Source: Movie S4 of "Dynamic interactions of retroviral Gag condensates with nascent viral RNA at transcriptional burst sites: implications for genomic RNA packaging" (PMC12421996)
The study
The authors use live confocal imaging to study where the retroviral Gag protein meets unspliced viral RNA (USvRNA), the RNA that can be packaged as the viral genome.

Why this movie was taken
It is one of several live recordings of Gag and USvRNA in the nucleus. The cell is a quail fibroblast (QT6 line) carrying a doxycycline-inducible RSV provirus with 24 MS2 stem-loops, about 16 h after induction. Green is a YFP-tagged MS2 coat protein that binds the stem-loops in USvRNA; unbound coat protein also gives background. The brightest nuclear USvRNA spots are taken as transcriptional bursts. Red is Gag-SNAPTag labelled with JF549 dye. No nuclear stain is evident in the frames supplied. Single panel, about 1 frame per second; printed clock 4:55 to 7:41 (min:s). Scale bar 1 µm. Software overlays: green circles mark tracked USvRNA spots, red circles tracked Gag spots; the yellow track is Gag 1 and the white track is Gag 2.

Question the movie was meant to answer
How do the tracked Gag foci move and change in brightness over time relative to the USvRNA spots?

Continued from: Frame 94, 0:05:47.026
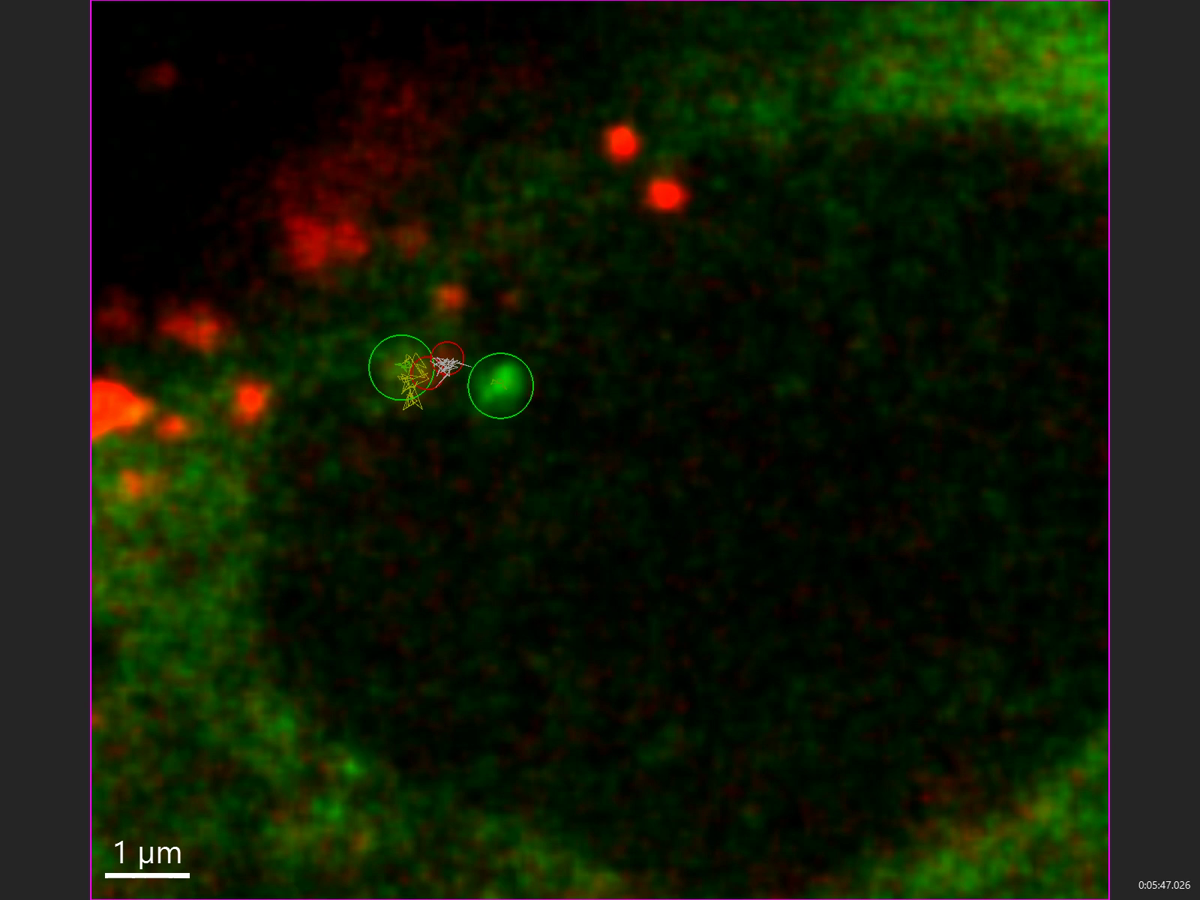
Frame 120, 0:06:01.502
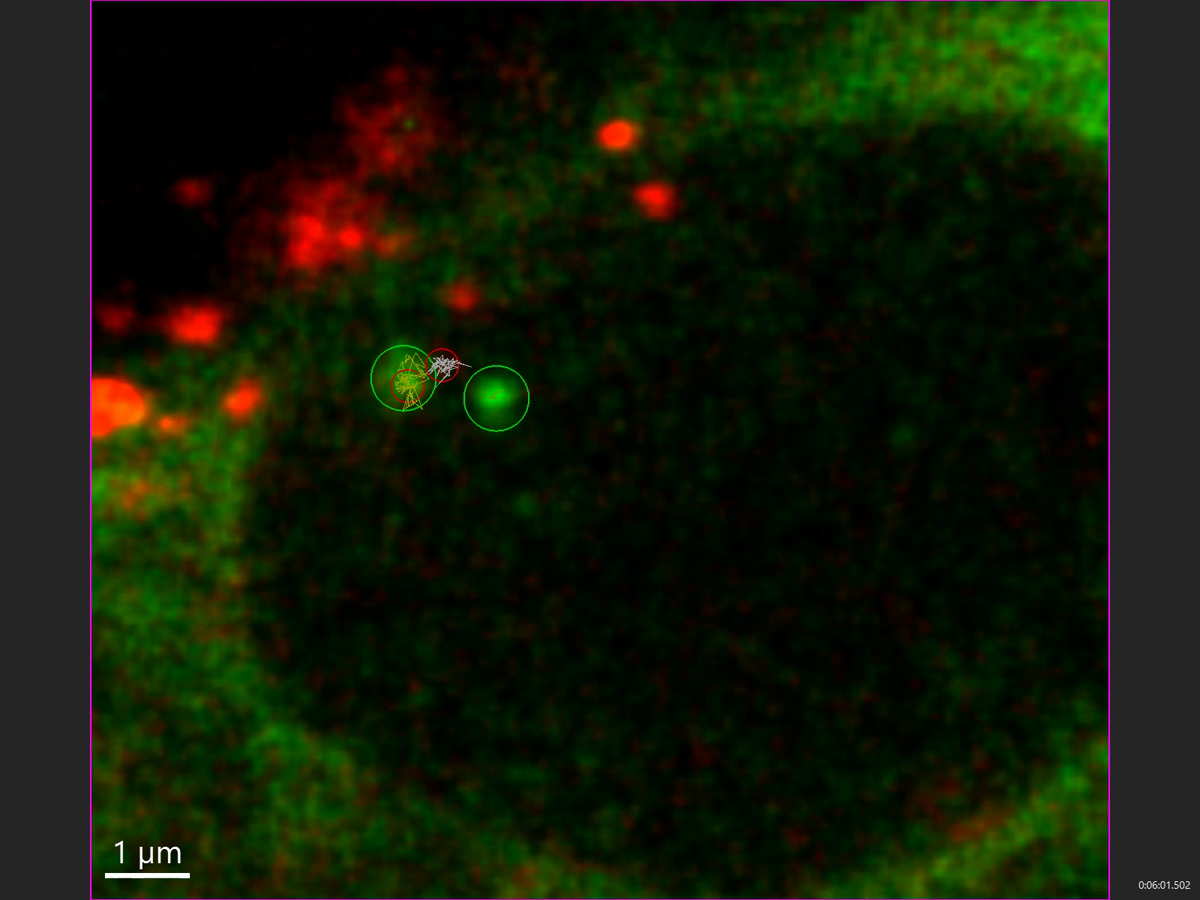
Gag 1 is back over the outer USvRNA focus within about a second and stays with it, so its marker's move toward the gap was brief. Over the next 13 s it lies mostly within 0.25 µm of the RNA centre. Meanwhile the outer RNA shifts about 0.13 µm and Gag 1 stays over it, which strengthens the case for reversible binding to the RNA or its immediate surroundings. Confinement in a shared chromatin pocket that moves as a unit would look the same.

Gag 2 also contacts this RNA, coming within about 0.25 µm a second into the interval and 0.3 µm midway, then retreats to 0.5 µm without merging with Gag 1. Neither Gag focus reaches the inner RNA, which stays bright, elongates and then rounds up again, so its shape change was a fluctuation.

Both tracked Gag foci are clear until about 5:54, then lose a third or more of their signal as the outer RNA and the marginal Gag cluster brighten. Two Gag foci fading together while RNA gains points to a depth change, and suggests that Gag and this RNA are sharpest at different depths. It gives no evidence of Gag accumulating or dispersing.

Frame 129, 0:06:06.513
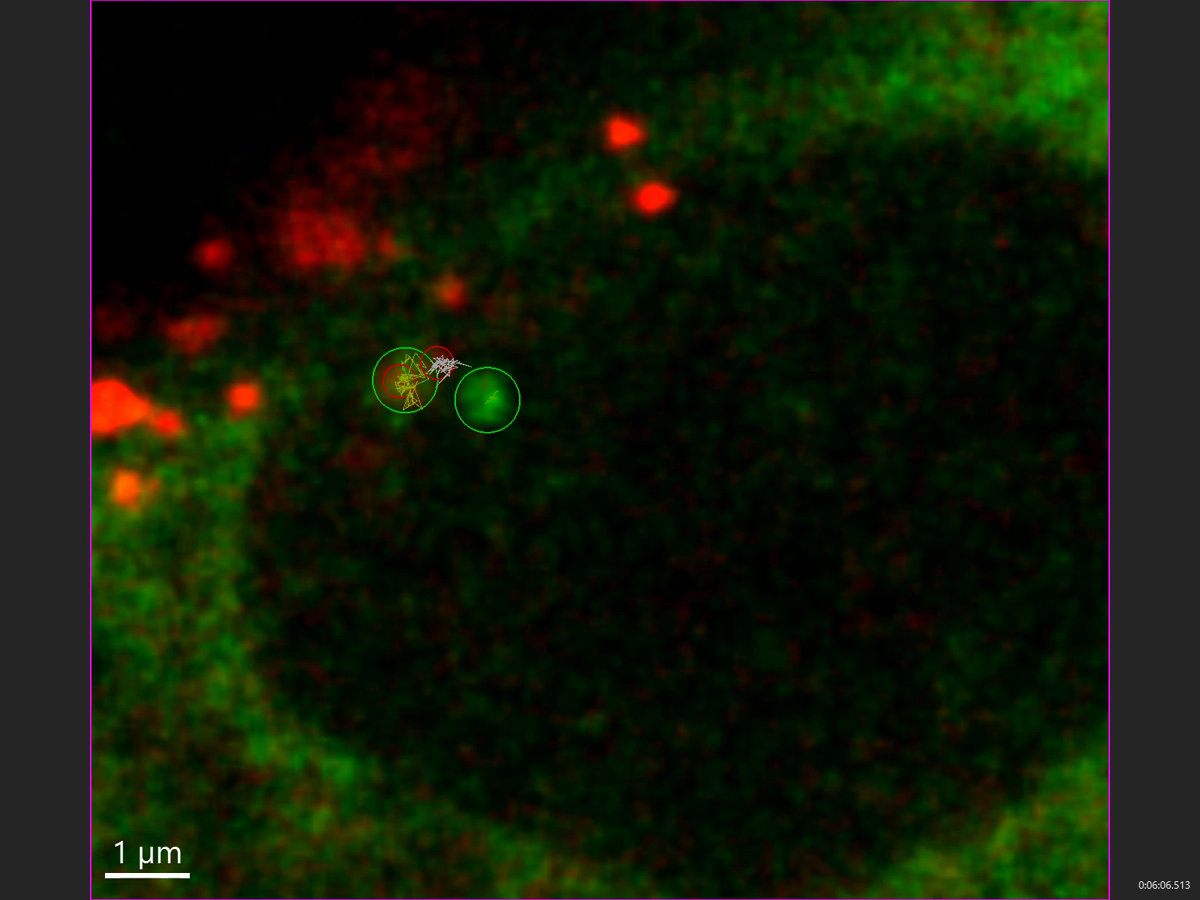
Gag 1 remains with the outer USvRNA focus for another five seconds, mostly within 0.1–0.2 µm of its centre. It briefly edges out and returns within about half a second, ending almost centred. With the preceding overlap, this gives about 17 s of near-continuous tracked association, favouring retention by the RNA or its surroundings over chance crossings, though co-confinement remains possible. Gag at that position roughly doubles over the last three seconds, while the outer RNA and the marginal Gag cluster each fade by about a third. Opposite changes of this kind fit a depth shift better than recruitment. Gag 2 briefly loses its marker, reappears 0.4–0.5 µm from the outer RNA and never reaches either centre.

The inner RNA moves about 0.1 µm toward the outer one, elongates again while bright, then dims and loses its compact core over the last second or so. Transcript release or spreading could do this. However, some other Gag foci sharpen as the margin fades, so a depth change is equally plausible, and such a brief dimming does not yet show that the burst is ending.

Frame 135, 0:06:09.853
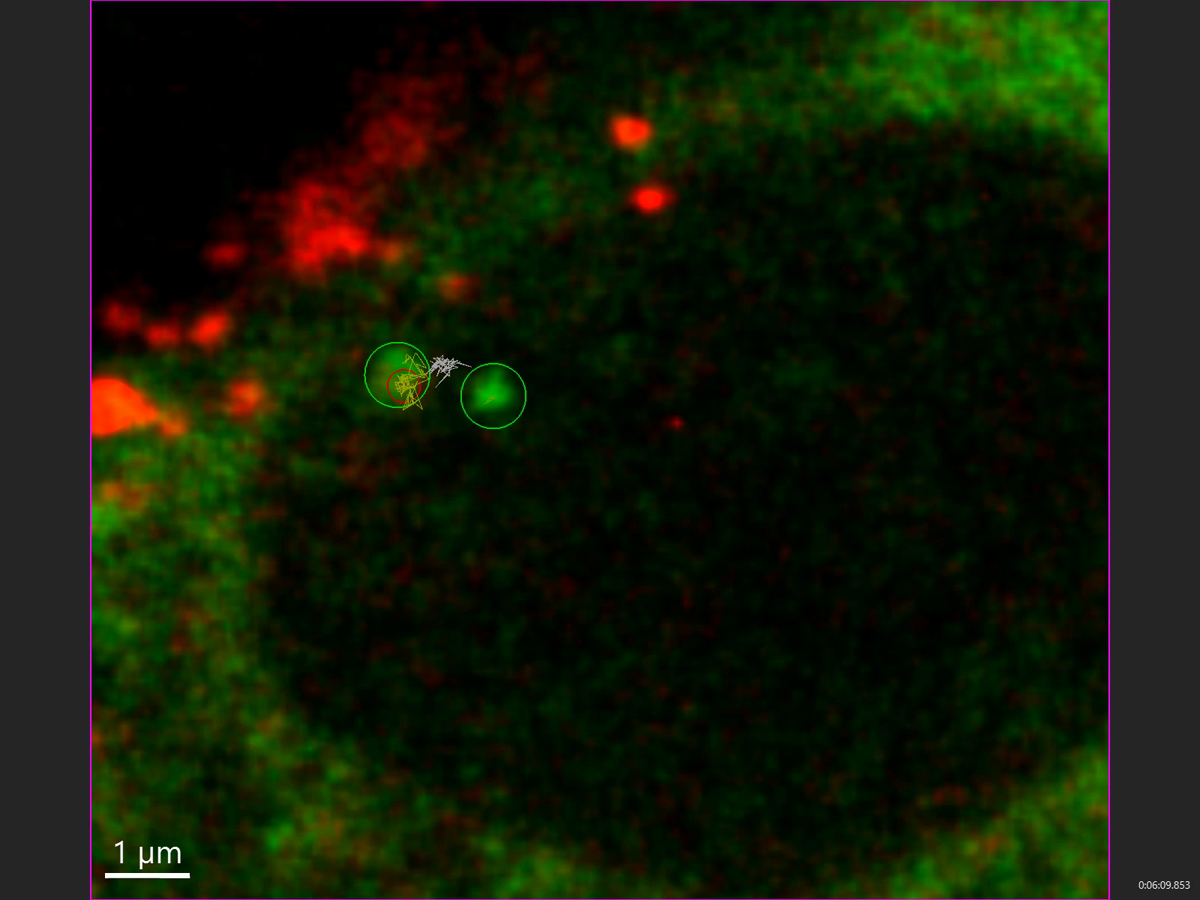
The inner USvRNA site regains its signal within about a second, so the dimming at the end of the last interval was a fluctuation and the burst had not ended. Its compact core returns while the marginal Gag cluster is still faint, so focus alone explains the recovery poorly. Nascent RNAs rearranging within the site could explain it, and the core is broader again at the end.

Gag 1 stays over the outer RNA, extending the near-continuous association to about 20 s, and ends roughly 0.15 µm from its centre. The RNA centre shifts about 0.1 µm away from the inner site without Gag 1 following, which fits loose retention better than rigid attachment. The faint Gag haze weakens there as the RNA looks fuller, giving no sign of accumulation, although marginal Gag brightening suggests a late depth change.

Gag 2 is detected only intermittently, about 0.45–0.5 µm from the outer RNA, so its final absence does not show departure. Isolated deep Gag specks are too brief to distinguish from noise.

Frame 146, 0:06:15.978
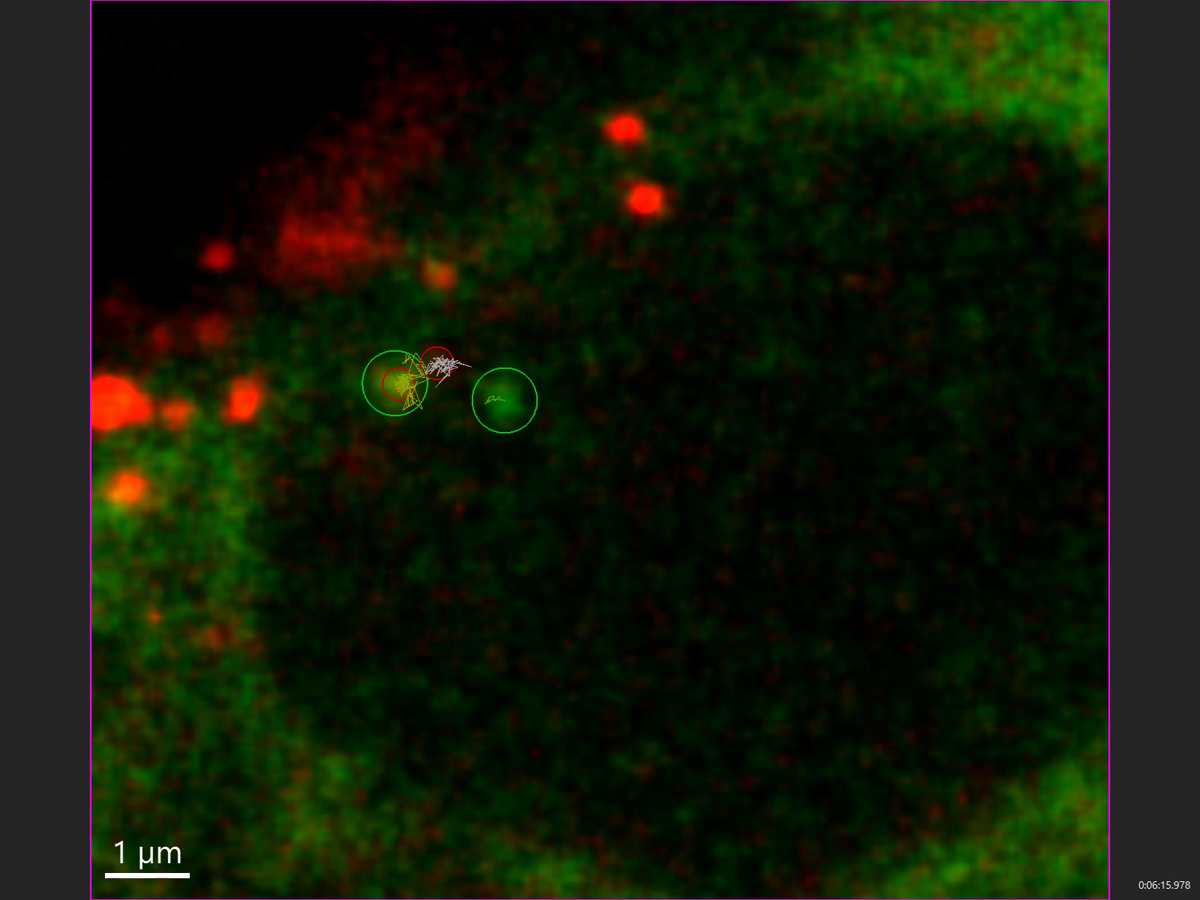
Gag 2 briefly joins Gag 1 at the outer USvRNA focus, so this RNA neighbourhood can be visited by both at once. Gag 2 reappears about 0.35 µm from the RNA centre, comes within roughly 0.25 µm for about a second, then returns to the gap, ending 0.55 µm away. The two Gag foci stay resolved about 0.3 µm apart. This looks like a transient encounter without capture or merging.

Gag 1 remains within about 0.1 µm of the RNA centre wherever it is clearly marked, extending the near-continuous association to about 26 s and strengthening the case for reversible retention. Its signal roughly doubles by the end, but it does so just as the outer RNA, after brightening midway, falls by about a third, and several cytoplasmic Gag foci sharpen too. Gag and this RNA therefore change in opposite directions, which fits a depth shift between foci at slightly different depths and does not show recruitment.

The inner RNA stays bright and compact for about 4 s, then fades sharply as its distance from the outer focus grows by some 0.15 µm. The marginal Gag cluster fades with it, favouring a depth change, though transcript release or spreading remains possible.

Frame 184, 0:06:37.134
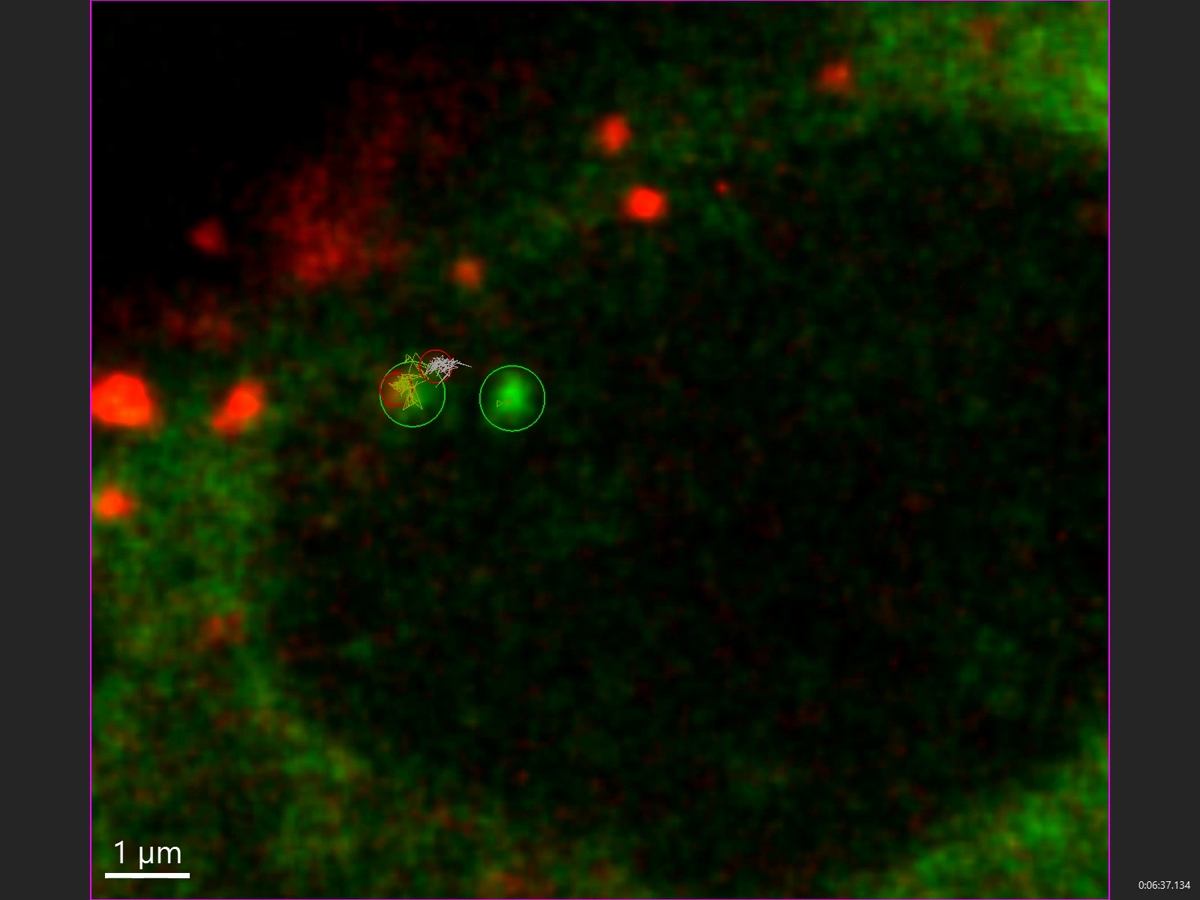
Gag 1 brightens while it stays with the outer USvRNA focus, extending the near-continuous association to about 47 s. Its signal averages roughly twice that of the first 20 s, whereas Gag 2 gains little. Recruitment of more Gag could do this. However, marginal Gag is dim and an untracked Gag patch just inside the inferred nuclear edge brightens too, so slow movement of this Gag toward the focal plane also contributes.

The geometry changes as well. The RNA centre drifts roughly 0.25 µm toward the inner site while Gag 1 hardly moves, so Gag 1 goes from almost centred to about 0.2 µm off-centre, on the cytoplasm-facing side. Something near the RNA, or loose contact with part of it, may therefore retain Gag 1; a rigid complex fits less well. Gag 2 stays nearly still, mostly 0.4–0.55 µm from the outer RNA.

The inner RNA recovers a compact core within about 4 s, weakens and broadens, then ends bright and elongated while marginal Gag is not especially bright. The previous fade was thus temporary, and transcript turnover probably contributes alongside depth changes.

Two Gag foci in the adjacent cytoplasm converge from 0.8 µm until unresolved, through clustering or overlap in depth.

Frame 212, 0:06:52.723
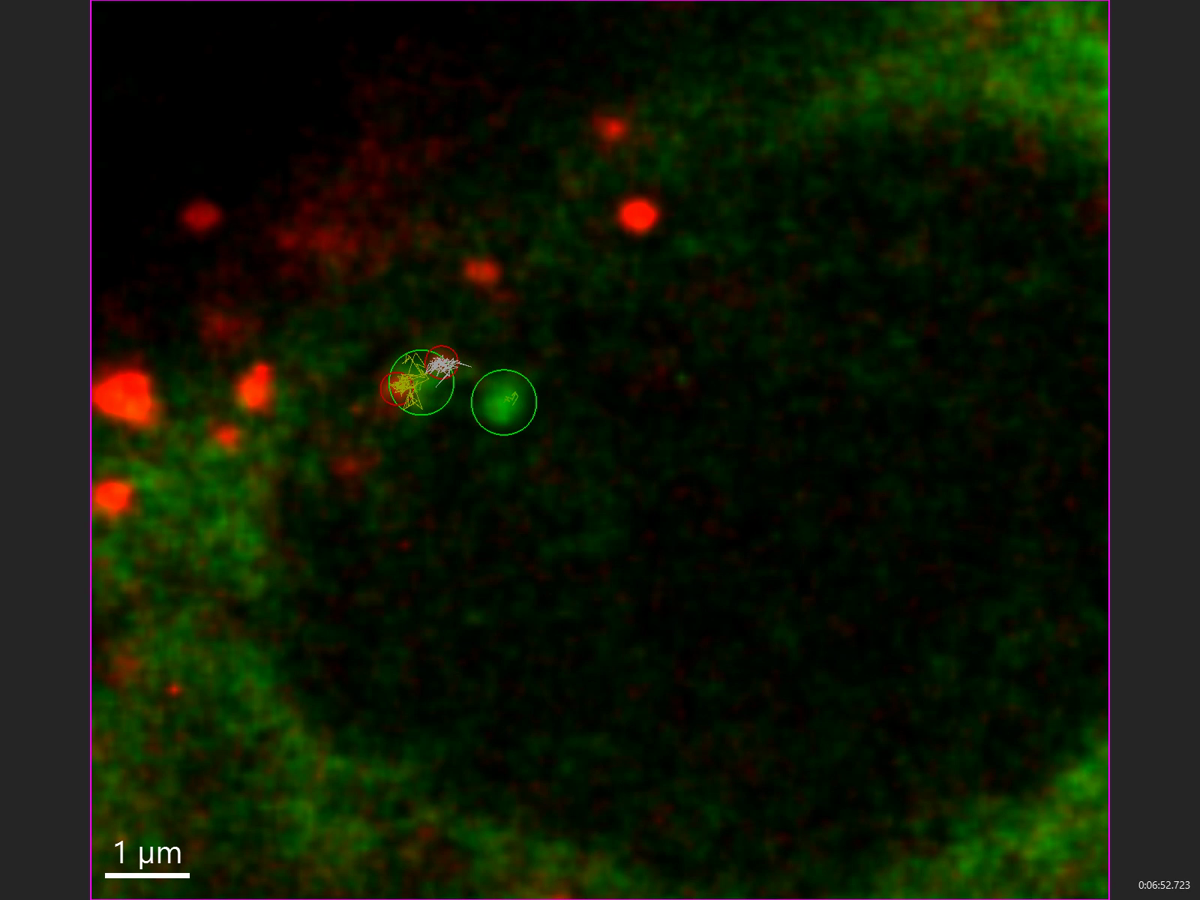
Gag 1 stays beside the outer USvRNA focus, extending its sampled association to about 62 s, but it behaves more as if held by a neighbouring structure than by the RNA core. It barely moves and stays about 0.2 µm from the RNA centre until the RNA shifts away late, leaving Gag 1 on the cytoplasm-facing edge at roughly 0.3 µm. The same shift brings the RNA within about 0.35 µm of the nearly stationary Gag 2. Gag 1 brightens by about a third over the last few seconds, after its overlap with the RNA has begun to shrink, so closer contact is not the cause. Marginal Gag dims at the same time, so depth may be. Gag 2 shows no such sustained gain.

Over the last 8 s the two RNA sites draw together from about 1.2 to 1.0 µm, probably through local chromatin motion. The inner RNA's brightness and shape fluctuate, and it ends dimmer and more diffuse. Marginal Gag fades too, so the burst need not be ending.

The faint Gag patch just inside the inferred nuclear edge persists, with no RNA focus there. The cytoplasmic Gag pair separates again to about 0.65 µm, so its earlier convergence was not lasting fusion.

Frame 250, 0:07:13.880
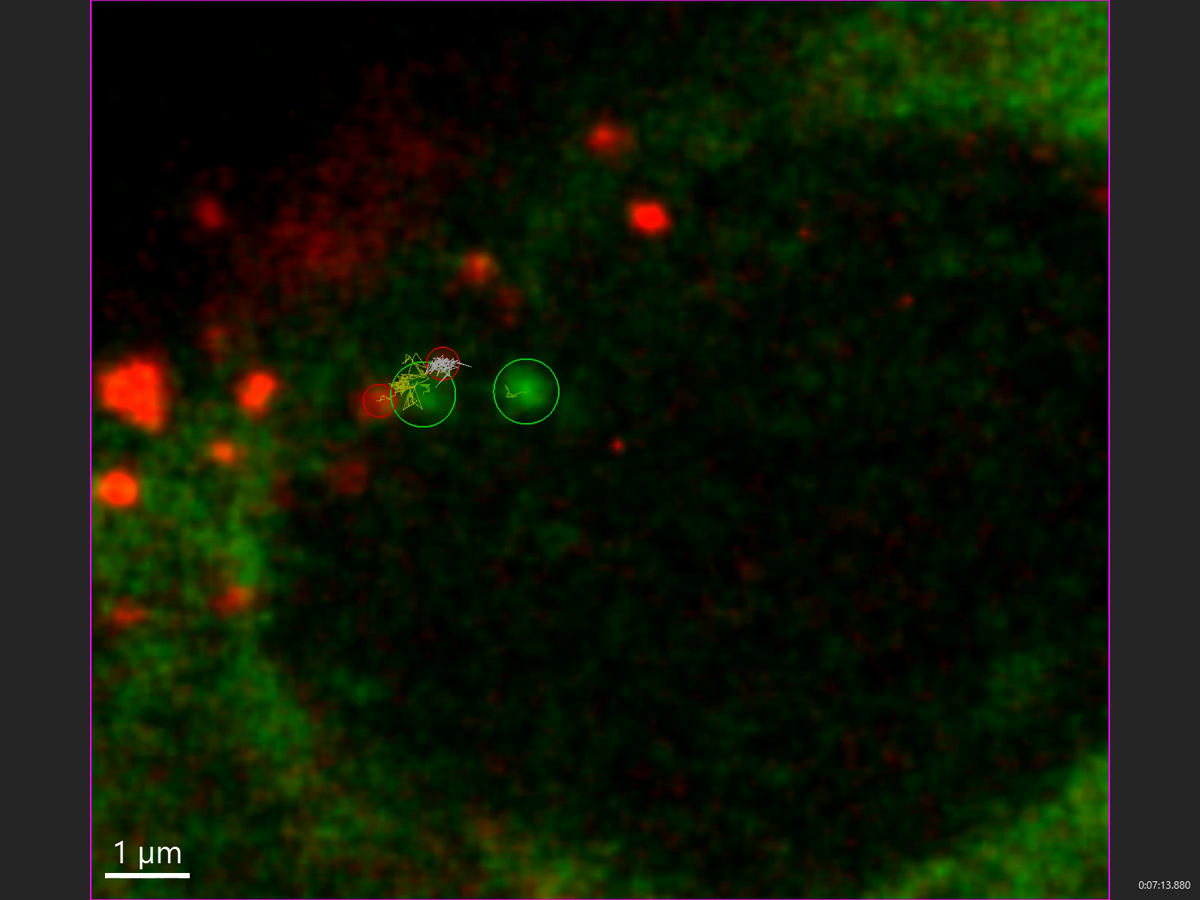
Gag 1 separates from the outer USvRNA focus and leaves no detectable Gag over it, ending an association tracked for about a minute. Over some 10 s it moves in small, continuous steps from the RNA's edge toward the cytoplasm, then stays 0.5–0.6 µm from the RNA centre. Most of this displacement is Gag 1's own, so the neighbouring structure I proposed did not hold it permanently. Release from weak binding or slow diffusion out of a chromatin pocket would both fit. No RNA signal visibly travels with Gag 1, so this is not evidence of genome export.

Gag 1 is brighter at this new position than at any time over the RNA, averaging about 2.5 times its level in the first 20 s, so contact with the RNA is not what makes it bright. Marginal Gag is dim and the untracked patch is clear, so Gag 1 has probably moved closer to the focal plane; further Gag assembly remains possible. Its compact, unbroken path makes a switch to another Gag focus unlikely.

Gag 2 remains nearly still, about 0.4 µm from the outer RNA. The inner RNA, visited by neither, brightens midway, then returns to about its starting level. Its distance from the outer RNA returns to about 1.2 µm, so their approach was temporary.

